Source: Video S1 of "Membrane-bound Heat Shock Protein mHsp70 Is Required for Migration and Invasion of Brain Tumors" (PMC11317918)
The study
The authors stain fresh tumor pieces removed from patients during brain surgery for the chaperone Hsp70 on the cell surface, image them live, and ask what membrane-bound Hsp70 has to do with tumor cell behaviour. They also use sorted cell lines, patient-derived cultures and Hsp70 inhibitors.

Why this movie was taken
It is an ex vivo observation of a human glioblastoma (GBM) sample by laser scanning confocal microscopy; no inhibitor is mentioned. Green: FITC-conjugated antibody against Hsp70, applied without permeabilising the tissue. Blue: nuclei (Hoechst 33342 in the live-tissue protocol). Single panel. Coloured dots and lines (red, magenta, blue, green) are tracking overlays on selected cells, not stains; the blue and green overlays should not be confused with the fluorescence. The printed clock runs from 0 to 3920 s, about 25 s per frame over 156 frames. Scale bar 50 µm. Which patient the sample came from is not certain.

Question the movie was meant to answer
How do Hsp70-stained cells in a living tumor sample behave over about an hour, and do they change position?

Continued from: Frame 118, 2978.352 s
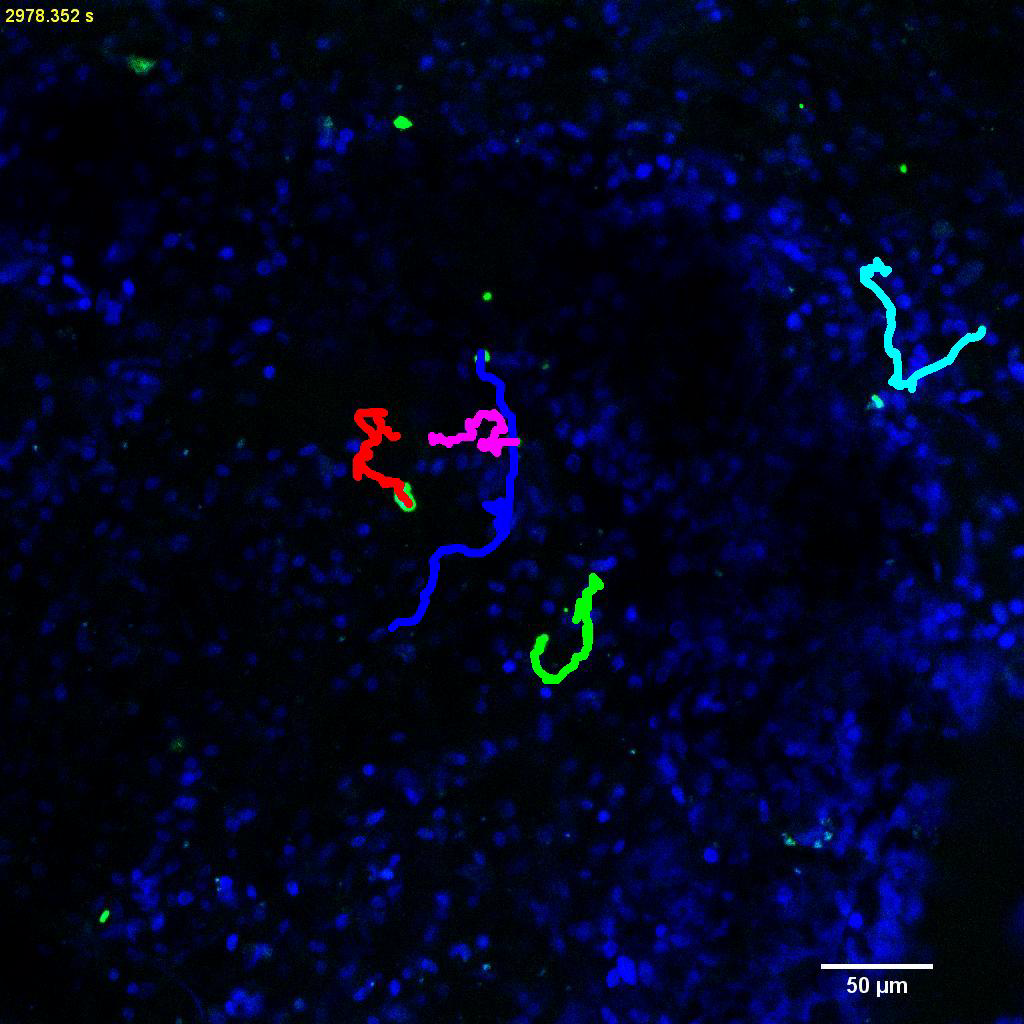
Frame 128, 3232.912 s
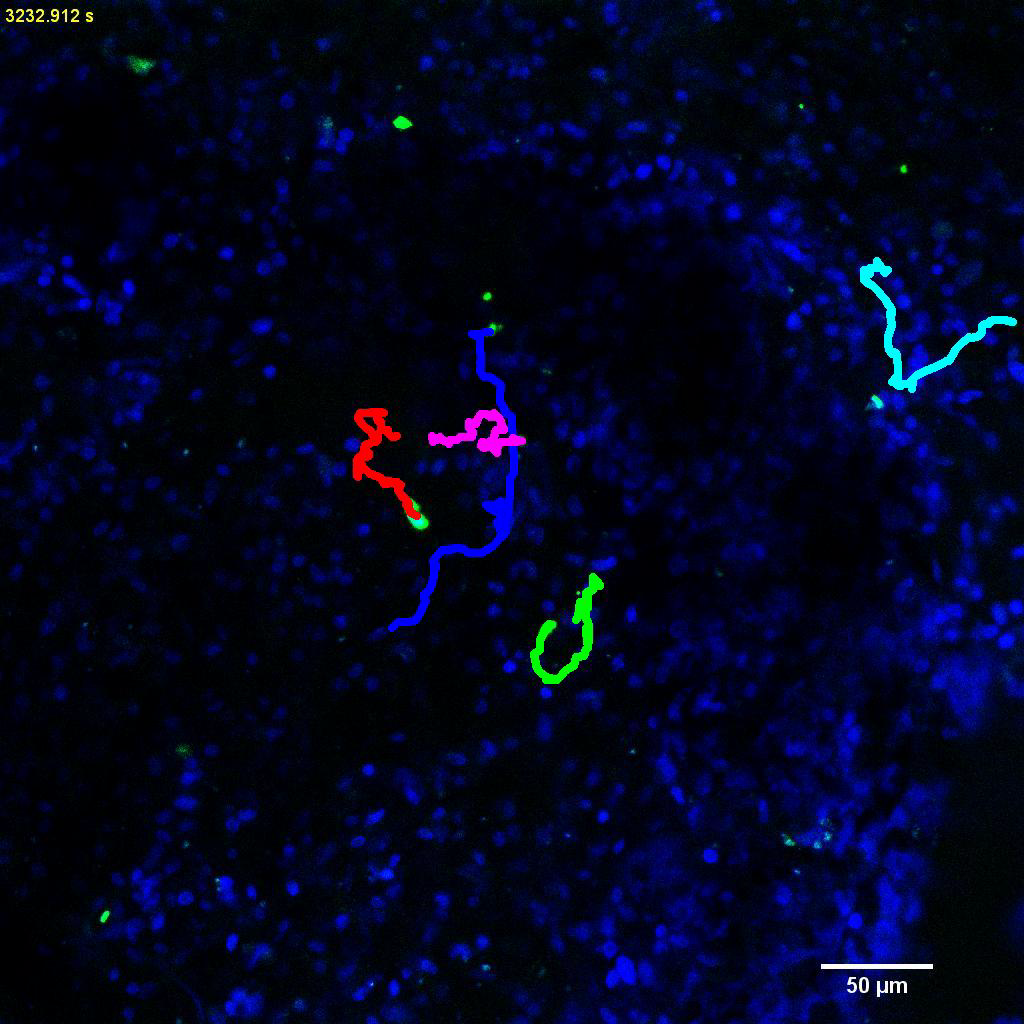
The Hsp70-stained cells again alternate between probing and bursts. The small deep cell climbs about 9 µm, then meets a choice: by roughly 3100 s its stain lies on both sides of the track tip, and afterwards persists on one side only as the cell begins to turn that way. Two competing protrusions, one winning and the other retracting, would explain this. A fixed stained spot lies roughly 15 µm ahead, but neither contact nor repulsion is shown.

The outer-zone cell dwells until about 3150 s, then surges at about 8–9 µm/min, faster than expected for glioma crawling and more leukocyte-like. The big cell inches forward, then advances about 4 µm in the last 50 s while growing longer and narrower, from about 14 by 8 to 17 by 7–8 µm, as a cell pushing into a narrow path would. Hoechst signal travels with its stain, strengthening the case that this is its own nucleus.

The larger deep cell moves about 7 µm while the small spot ahead advances about 9 µm. Their 17–21 µm separation makes a second cell plausible, besides a leading edge. The former partner barely moves, and neighbouring nuclei stay put.

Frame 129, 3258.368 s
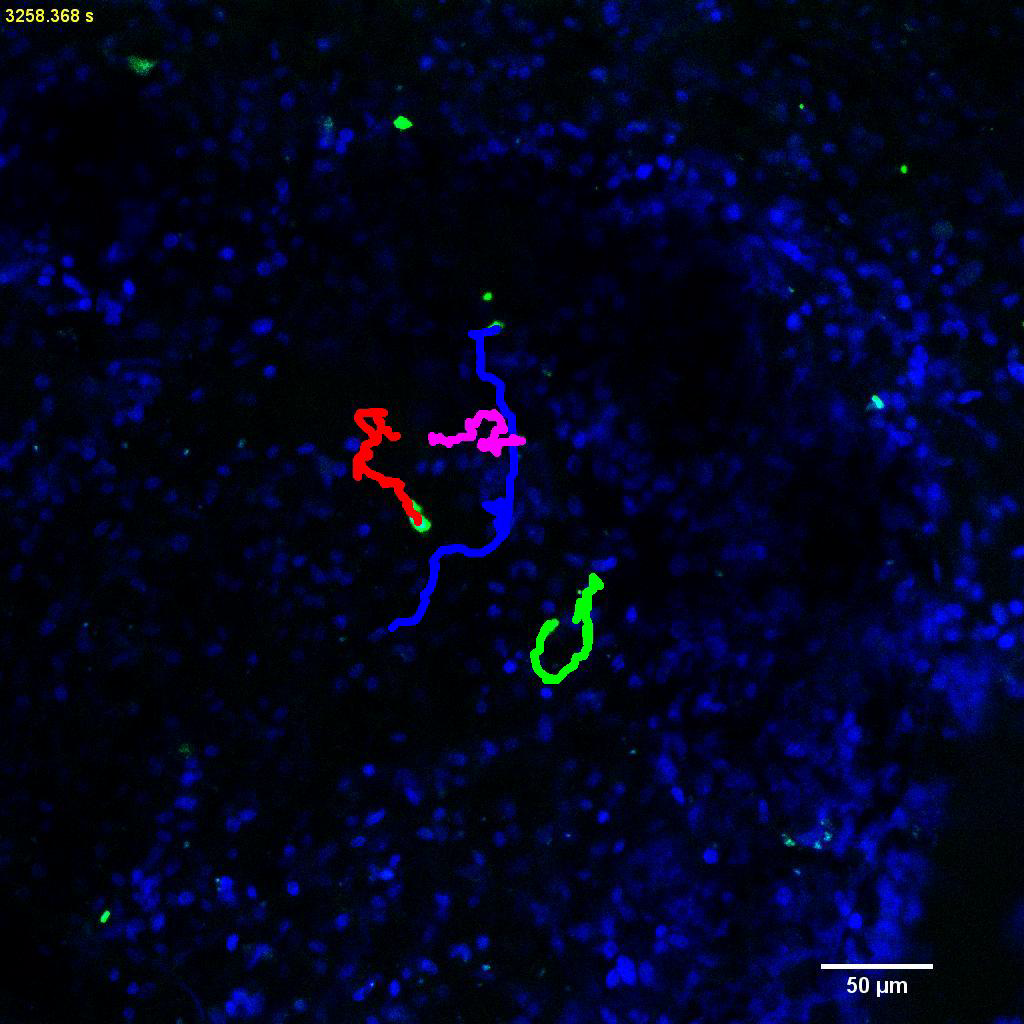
The outer-zone cell is probably crawling out of the imaged area rather than dying or losing its stain. Its track had come within about 5 µm of the field boundary, and now a sliver of Hsp70 stain sits at that boundary at the same level while the track is gone. Covering that gap in 25 s would need roughly 10 µm/min, close to its recent surge. The stained cluster it had lingered beside stays in place, as do the surrounding nuclei, so the cell has left the cluster behind in otherwise stationary tissue.

The small deep cell edges about 2 µm further to the side where its stain had persisted. The stain now caps the track tip, which modestly supports the idea that one protrusion has become the front. The big cell continues forward by only 1–2 µm, still elongated and with Hoechst signal inside its stain, and the larger deep cell shifts about 1 µm. The former partner remains arrested.

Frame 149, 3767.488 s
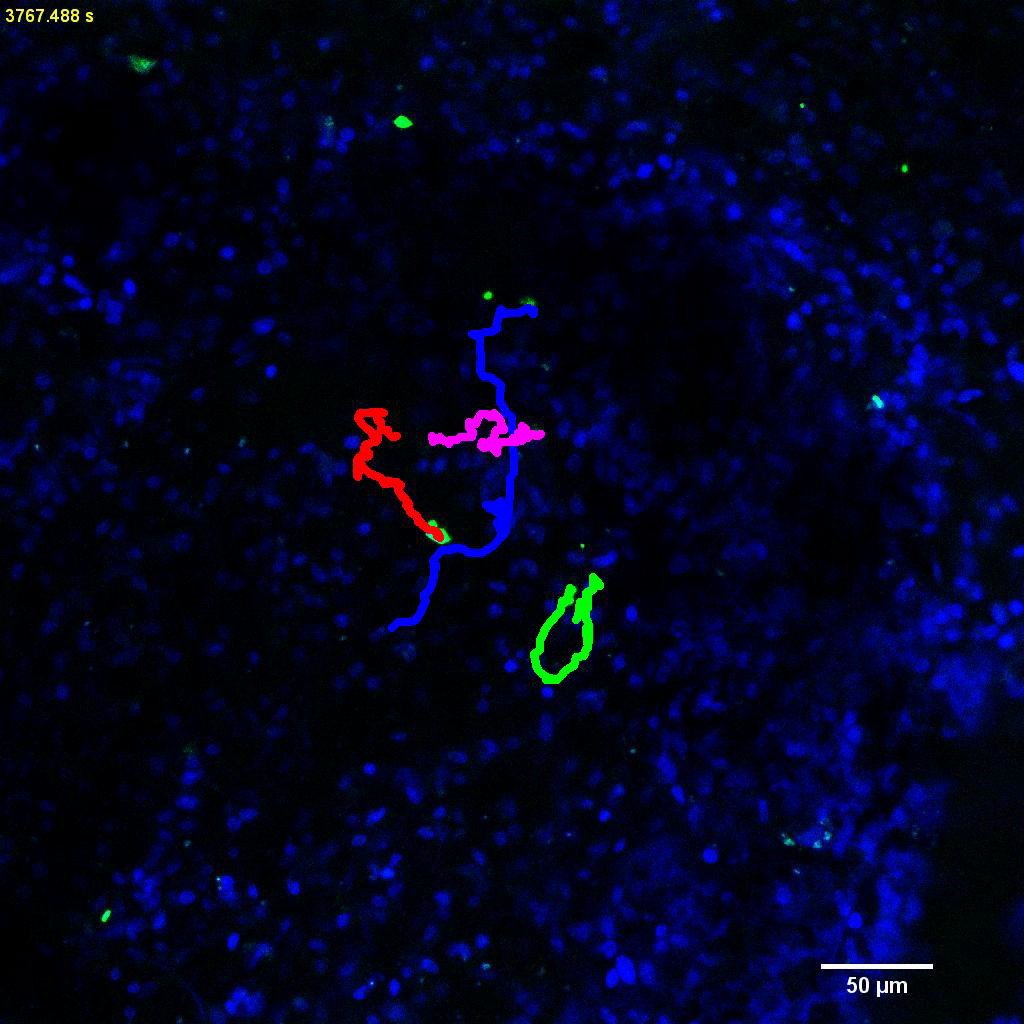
The Hsp70-stained cells stay motile but in short, separately timed steps, suggesting each runs its own cycle of protrusion, advance and arrest. The small deep cell climbs about 7 µm toward the fixed stained spot, then turns aside before overlapping it and moves off in two pauses-and-steps. Its average falls to roughly 2–3 µm/min, so steering around an obstacle is plausible, though repulsion is unproven.

The big cell advances about 12 µm, mostly before 3590 s, then stops. Its former partner shows stain ahead of its stationary track by about 3440 s and later moves about 8 µm, half of it after 3690 s, as if a protrusion led the body.

The larger deep cell travels about 16 µm, fastest near the end. The small spot ahead keeps 19–24 µm away, slows with it and speeds up with it after about 3590 s, which makes a link between them more likely, either the tip of a thin leading process or a second cell moving in step.

Neighbouring nuclei and other stained spots remain fixed.

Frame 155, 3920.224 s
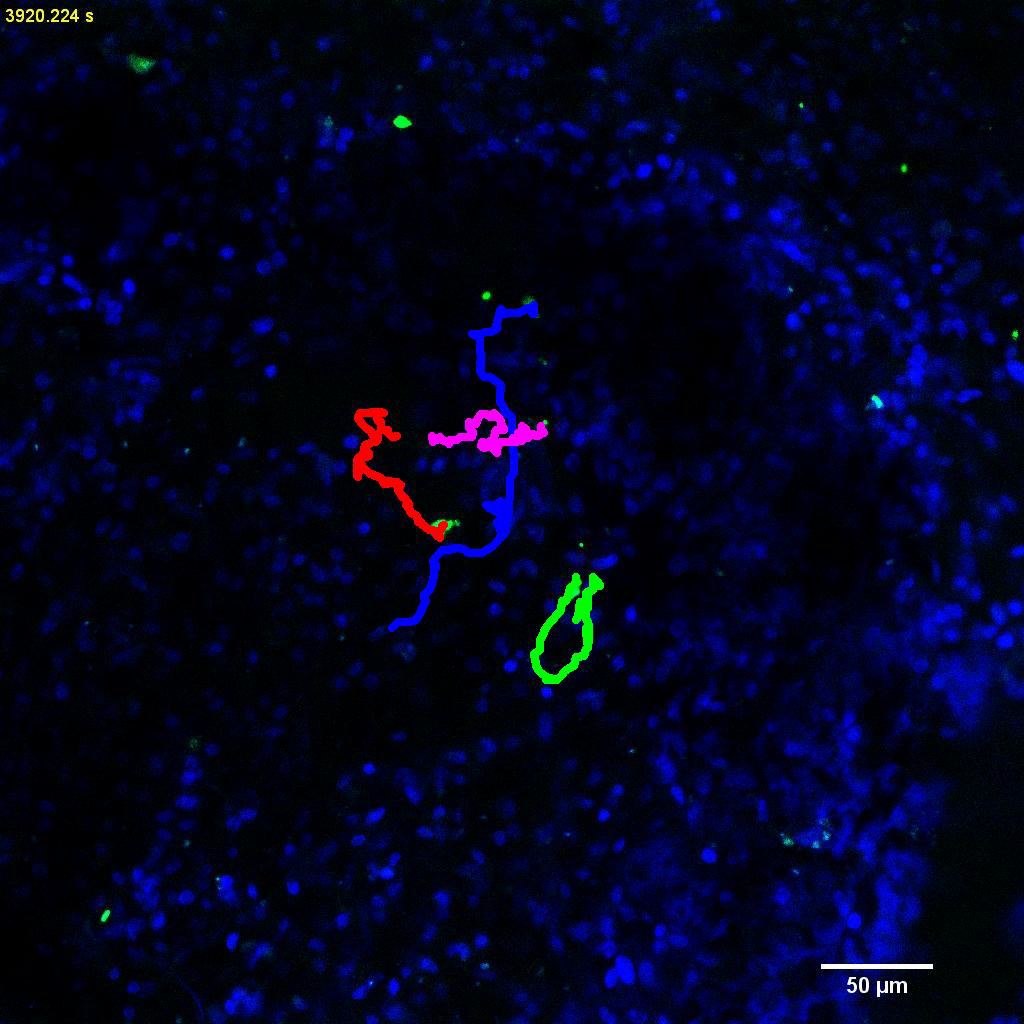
The Hsp70-stained cells end the hour still probing and stepping. The big cell's body moves only about 3 µm, but from about 3840 s its stain shifts from around the track tip to a patchy extension reaching some 7–8 µm to one side, probably a new protrusion turning the cell. The former partner edges 2–3 µm, with a compact stained knob brightening ahead of it after about 3890 s. The small deep cell stays arrested while its stain dims and contracts, so it may be leaving focus as well as bleaching.

The larger deep cell moves about 4–5 µm, while the small spot ahead ends almost where it began, so the gap closes from about 23 to 20 µm. This slightly weakens the idea of two cells moving in step; a body catching up with its tip, or nearing a separate cell, remains possible. A stained spot also appears at the outer-zone boundary around 3840 s, perhaps the departed cell returning or another arriving.

Over 65 min, the small deep cell has relocated about 155 µm, whereas the larger deep cell's loop leaves it only about 12 µm from its start. Stained cells therefore do change position here, while several compact stained spots stayed fixed, and neither cell identity nor Hsp70's role is settled.

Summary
Hsp70 is normally an intracellular chaperone. In this unpermeabilised glioblastoma piece, the antibody should mark mainly its membrane-bound pool, though leaky cells or antibody uptake could also give signal. A few stained cells crawl independently through tissue whose nuclei and several compact stained spots stay nearly fixed.

The small deep cell averages about 5 µm/min by 942 s, probes back and forth until about 1960 s, runs nearly straight by 2469 s, and ends about 155 µm from its start. The big round cell doubles back, then advances by elongating and rounding up, ending about 47 µm away. Its partner separates from it and ends about 50 µm from its start. The larger deep cell squeezes between nuclei and loops back to within about 12 µm of its origin. The outer-zone cell lingers by a fixed stained cluster, turns away after about 2550 s, and reaches the field boundary around 3230–3260 s. Stop-and-go travel, reversals and stained knobs that reach out before the body follows suggest repeated cycles of protrusion, contraction and repolarisation.

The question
Some Hsp70-stained cells clearly change position within the hour, while other stained bodies do not. Comparing 0, 942, 2469, 3233 and 3920 s shows five tracked cells taking separate, bending paths; a pair of spots entering from the tissue edge and at least one other untracked body also move. Several compact stained spots shift only about 1–5 µm, so tissue drift cannot explain the travel. Some of these fixed spots are only 4–8 µm wide without clear Hoechst signal, so they may be debris rather than non-motile cells. Shape changes, especially from 2390 to 2469 s and 3720 to 3920 s, support active crawling.

The movie therefore answers the positional question clearly, but the behavioural one only partly. The tracked cells were selected, their tracks hide part of the stain, and depth is unresolved. Without an inhibitor or lineage marker, it cannot show that membrane Hsp70 drives movement or that the movers are tumor cells.

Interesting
1. The movers reach 5–10 µm/min in bursts. Patient-derived glioblastoma cultures moved at about 19–42 µm per hour, faster when membrane Hsp70 was high [PMC12367852], whereas T cells in mouse tumors averaged a few µm per minute [PMC6423744]. The movers could be microglia, macrophages or other leukocytes, possibly binding antibody through Fc receptors. I am confident of the speed, moderately so of a leukocyte-like mode, and unsure of identity. Fc block, an isotype control and live CD45 labelling alongside a tumor marker would test this.

2. The big cell's stained body shrinks from about 20 µm at 0 s to about 9 by 15 µm at 2469 s and 8 by 14 µm at the end, losing roughly four fifths of its stained area. Bleaching probably contributes, because several fixed stained spots also lose about 40–70% of their area and the diffuse stain fades. The greater loss in the big cell could add shedding, internalisation, compaction or a change of focus. Confidence is low; z-stacks, a membrane dye and surface-quenching assays would separate these.

3. Rounded stained knobs stand 7–12 µm ahead of or beside cell bodies, sometimes joined by thin strands, and the body often follows them. The paper's overlay-free view of the same field shows this clearly for the small deep cell, the larger deep cell and the big cell, so it is not just the part left uncovered by the tracks. It could report surface Hsp70 carried into leading protrusions, or simply membrane and cytoplasm pushed forward. Confidence is moderate that these are protrusions and low that Hsp70 is enriched there. Monovalent Fab with a general membrane dye and an F-actin reporter would test it.

